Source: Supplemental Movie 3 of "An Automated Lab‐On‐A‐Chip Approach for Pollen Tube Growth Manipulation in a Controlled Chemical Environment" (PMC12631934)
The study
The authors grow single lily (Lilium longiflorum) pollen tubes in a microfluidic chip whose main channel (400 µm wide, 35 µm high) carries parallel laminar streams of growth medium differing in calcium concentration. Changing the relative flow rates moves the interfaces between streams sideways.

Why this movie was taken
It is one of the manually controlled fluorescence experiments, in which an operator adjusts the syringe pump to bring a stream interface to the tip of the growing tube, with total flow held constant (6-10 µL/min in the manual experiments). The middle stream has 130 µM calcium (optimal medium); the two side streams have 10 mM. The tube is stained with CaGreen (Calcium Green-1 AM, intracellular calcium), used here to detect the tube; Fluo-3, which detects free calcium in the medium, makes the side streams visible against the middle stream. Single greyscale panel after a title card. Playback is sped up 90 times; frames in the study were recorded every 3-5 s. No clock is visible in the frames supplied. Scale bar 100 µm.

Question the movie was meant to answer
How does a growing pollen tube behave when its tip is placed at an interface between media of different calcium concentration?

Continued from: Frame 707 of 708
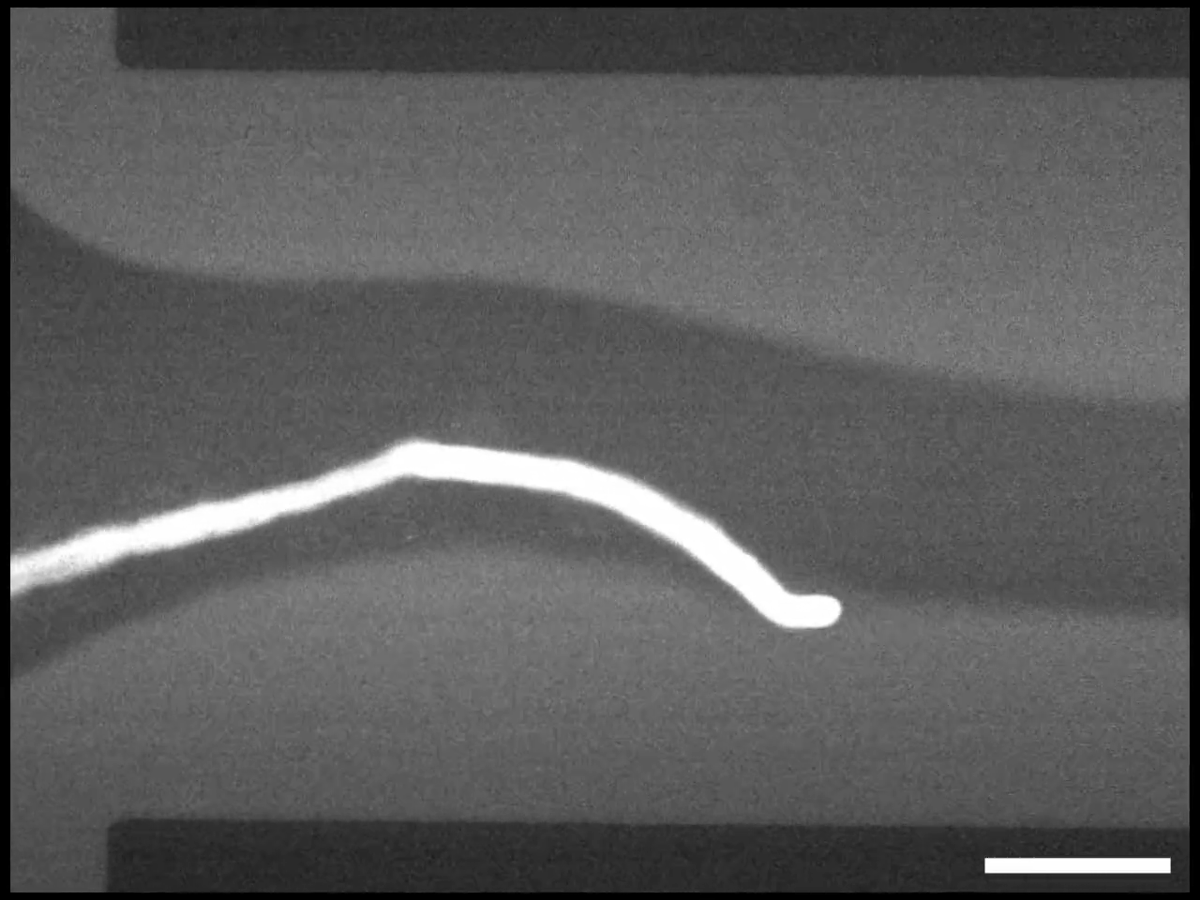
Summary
The lily pollen tube extends by secreting soft wall at its turgor-driven apex (known from other work), so shifts in the secretion site are preserved as bends. Assuming 3-5 s per frame, frames 61-707 span about 32-54 min. By frame 103 the whole shank had swung passively and the apex had bulged while growing slowly, at about 3-5 µm/min. By frame 157 (about 5-8 min after frame 61) growth had sped up and a new cylinder had emerged 20-25° off the old axis, in 130 µM medium. The cell then added roughly 210 µm at a near-constant 4.5-8.5 µm/min. Between frames 247 and 571 (about 9-43 min) it curved away from the nearer 10 mM stream, whose boundary came no closer to the dome than about 20-25 µm. Around frame 583 (26-44 min) the opposite boundary was moved inward, and by frame 641 (29-48 min) the apex had reached it. By frame 707 (32-54 min) new wall ran about 45° off the previous axis, along the interface.

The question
Partly answered. When its tip met the 130 µM/10 mM boundary, the tube kept growing and turned sharply back toward the optimal medium, then followed the interface. It didn't stall, burst or grow on into the 10 mM stream. Frames 641 (contact) and 707 (turn) show this, and the stationary older bend identifies the kink as new growth. The turn began within about 10 frames of contact, which supports avoidance of high calcium, probably through a shifted secretion site or stiffening of the exposed flank. In companion movies from this study, tubes beside 5, 7.5 and 20 mM streams also turned away and grew obliquely across the flow. Alignment with flow therefore does not explain every such turn. But this is one contact by one tube, the final heading matches the flow here, and earlier turns (frames 157-571) happened without visible contact. Calcium therefore isn't proven as the cause.

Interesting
1. The tube turned repeatedly within 130 µM medium (frames 103-571). The kink near frame 300 formed while the whole shank was being swung the same way, so flow drag on the soft apex is a good candidate for that one; elsewhere the secretion site may wander. I am confident of the turns, not their cause. Test: repeat with 130 µM in all streams, at several flow rates.

2. Growth rate hardly changed through the 45° turn. The cell may relocate secretion without reducing its total, so that direction and rate are regulated separately. Reasonably sure, since tip position tracked at every second frame shows no pause. Test: image a vesicle or exocyst marker during contact, and label pectin esterification to detect one-sided stiffening.

3. Calcium Green-1 signal in the older shank was steady until about frame 285, began rising around the swing and kink, and saturated by about frames 370-490, long before contact. The medium's signal stayed constant, so display gain is unlikely; rising cytosolic calcium, dye redistribution or a change of focus remain possible. Test: use a ratiometric calcium sensor with a volume marker, at exposures that do not saturate, and look for asymmetry across the dome at contact.

